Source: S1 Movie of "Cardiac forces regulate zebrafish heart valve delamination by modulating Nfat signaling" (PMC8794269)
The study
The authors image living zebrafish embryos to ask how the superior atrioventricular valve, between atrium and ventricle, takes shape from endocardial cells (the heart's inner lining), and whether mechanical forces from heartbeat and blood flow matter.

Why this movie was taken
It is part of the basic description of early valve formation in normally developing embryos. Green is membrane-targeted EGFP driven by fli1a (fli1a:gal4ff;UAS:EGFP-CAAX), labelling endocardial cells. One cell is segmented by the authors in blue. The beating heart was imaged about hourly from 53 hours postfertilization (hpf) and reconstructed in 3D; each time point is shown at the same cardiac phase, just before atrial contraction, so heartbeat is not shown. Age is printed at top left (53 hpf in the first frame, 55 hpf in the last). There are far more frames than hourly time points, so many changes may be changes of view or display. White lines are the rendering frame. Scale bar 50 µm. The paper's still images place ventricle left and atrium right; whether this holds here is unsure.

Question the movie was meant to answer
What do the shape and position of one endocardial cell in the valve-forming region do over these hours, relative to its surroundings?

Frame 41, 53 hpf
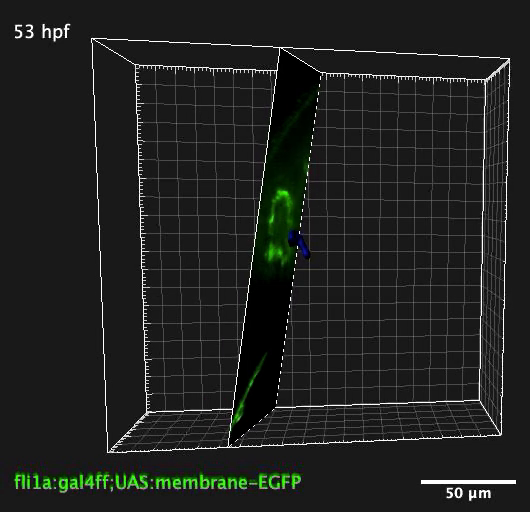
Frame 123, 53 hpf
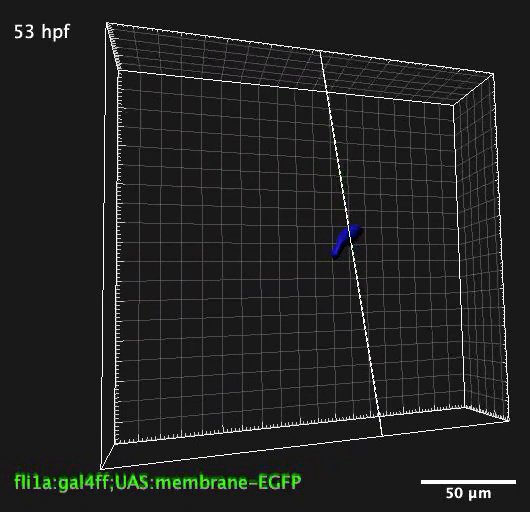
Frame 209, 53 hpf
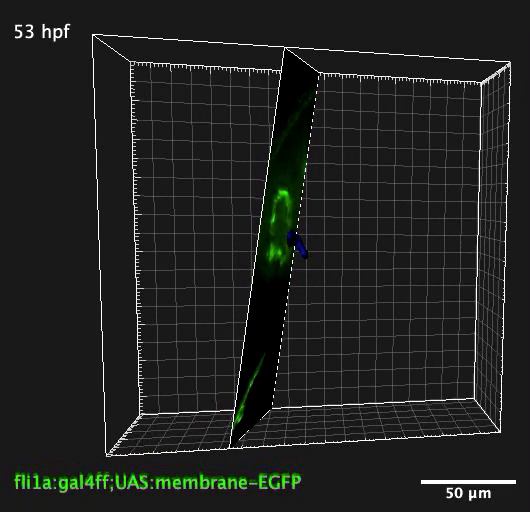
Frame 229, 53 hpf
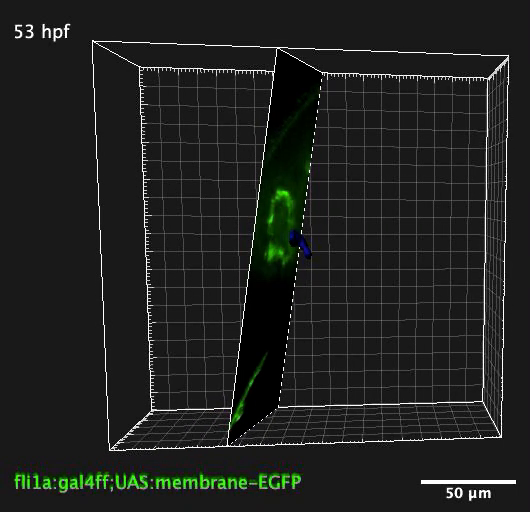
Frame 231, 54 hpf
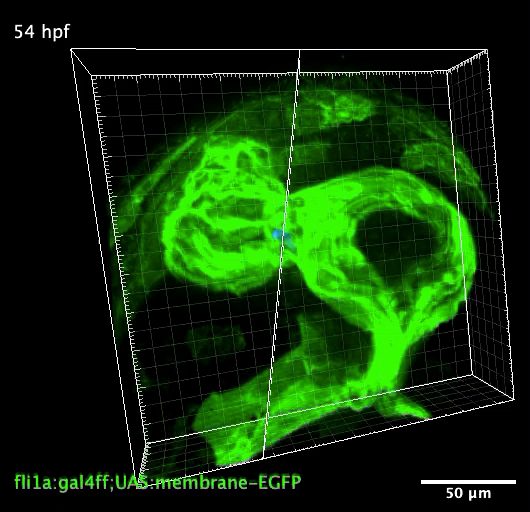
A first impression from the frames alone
The cell gathers its bulk where its thin atrial-side arm first lay and loses its ventricular knob. Seen: at 53 hpf the cell is a bent rod with a thick ventricular-side end and a narrow arm. At 54 hpf it is a hook with a distinct knob. At 55 hpf it is one stout block mostly on the atrial side. Matched edge-on views in the notes give about 22, then 19-20, then 16 µm. Moving the section plane changes how much lies on each side but cannot straighten a hook or shorten the cell. Established: from other work, canal endocardial cells extend protrusions into the cardiac jelly at this age. Inference: a body following its own process, meaning single-cell ingression or delamination, fits better than passive bending of a sheet. Folding, or rounding before division, could also shorten and thicken a cell.

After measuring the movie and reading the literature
A valve-forming heart cell shortens while changing sides
Over two hours the single heart-lining cell drawn in this movie (1 of 1 followed) changes from a bent rod into a shorter, broader block lying mostly on the atrial side of the section plane, which fits the authors' statement that it is migrating into the jelly where the valve forms, although its movement through the tissue could not be measured.

The main test of the proposed movement failed: the cell could not be placed against fixed tissue. Registering the heart between hours gave contradictory displacements and a control error of 1.8-3.0 µm. Neighbours, nucleus and a second segmentation are not in the file. What follows concerns one cell in one embryo, outlined three times.

The zebrafish superior valve begins when cells at the ventricular edge of the canal push processes into the cardiac jelly and then move in. The movie follows one of them. The rendered cell does shorten. With the shaded side included, its longest edge-on diameter is 22.4-23.9, then 20.3-21.6, then 17.0-18.0 µm from the back, and 22, then 20-21, then 16-17 µm from the front; blue-only masks agree at three thresholds. The ventricular face shrinks from 86-99 to 50-52 µm2 and the atrial face grows from 102-111 to about 153 µm2, but this division follows a plane that the authors placed anew each hour.

Several measurements oppose the first wording. The knob is smaller, not lost. Edge-on thickness at 55 hpf equals that at 53 hpf; broadening is seen only face-on, mainly in the last hour, and face-on length is not monotonic. Reach on the atrial side and crude volume show no steady trend.

The likeliest account is still a leader cell entering the jelly while its ventricular part is drawn in. The caption says that this cell migrates into the jelly over three hours. S1B' shows a process first and a larger body farther towards the atrium later. The model in S3C draws such a cell with a process at 50 hpf and compact at the atrial end of the cluster by 65 hpf, supported by seven photoconverted embryos. Another group reports collective ventricle-to-atrium migration at these hours. Single-cell ingression is the weaker part of the proposal, since the authors find that cells do not become individualized.

The main rival is uneven segmentation: display gain rises sharply after 53 hpf, and the last object is blocky and broad precisely in depth. Folding is untested. Division soon after 55 hpf is unlikely if the elongated cell at 56-57 hpf in S1B' is the same one.

S2 Movie shows process-bearing cells in another embryo at one time only. The finding is therefore mostly what the movie was made to show. Hourly shape numbers for one cell are what remains, a lead for re-segmentation and tracking rather than a result.

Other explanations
1. Segmentation and display differences between hours (about 25% as the main cause; probably contributes anyway). FOR: 53 hpf is rendered much dimmer than 54 and 55 hpf; the 55 hpf object has blocky edges in depth and broadens only in that direction, as would happen if neighbouring membrane were included. AGAINST: edge-on shortening is ordered at all three hours, from both sides and with every mask. Needs re-segmentation of the raw stack, which is not available.

2. Passive folding or whole-wall movement (about 10%). FOR: no neighbour is segmented; registration suggests a pose change of several degrees. AGAINST: folding alone need not shrink one lobe and broaden another. Untested.

3. Rounding before division (about 5%). FOR: shorter. AGAINST: lobed, not spherical, at 55 hpf; S1B' shows an elongated arrowed cell at 56-57 hpf, assuming it is the same cell.

4. View or section-plane change alone: rejected as the sole cause of the shortening, because whole silhouettes from front and back agree; not rejected as a cause of part of the side-to-side change.

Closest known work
PMC8794269 (source; passages opened, Fig 1, S1, S3 and S7 viewed) is nearest: same cell reported as migrating, and S3C draws the process-bearing cell becoming compact at the atrial end of the cluster. What is left: hourly shape numbers for one cell at 53-55 hpf.

PMC11095463 (passages opened): protrusions from 48 hpf, then two to four cells migrate collectively ventricle to atrium; scored per heart in egr3 mutants, no single-cell shape series in the passages read.

PMC4894956 (passages opened): clustered ventricular-side cells protrude at 48 hpf and later enter the jelly; Supplementary Movie 4 segments one cell at 48 hpf only.

PMC13025464 (review, passages opened): partial EndoMT and collective migration from about 50 hpf.

PMC13101866 (passages opened): canal endocardial volume falls from 36 hpf, nuclear volume still reduced at 54 hpf; our volume estimate is too coarse to compare.

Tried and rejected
First blue mask missed shaded faces and picked up text; replaced. Overview registration gave contradictory displacement. Two-view volume too imprecise. Grid-period scale check inconclusive, giving 10 or 19 px, probably harmonics. 'Loses its knob' rejected. 'Thickens' rejected in the edge-on view and kept only for the face-on view at 55 hpf. Literature searches for rear retraction of a valve leader cell found none, but they match open titles and abstracts only.

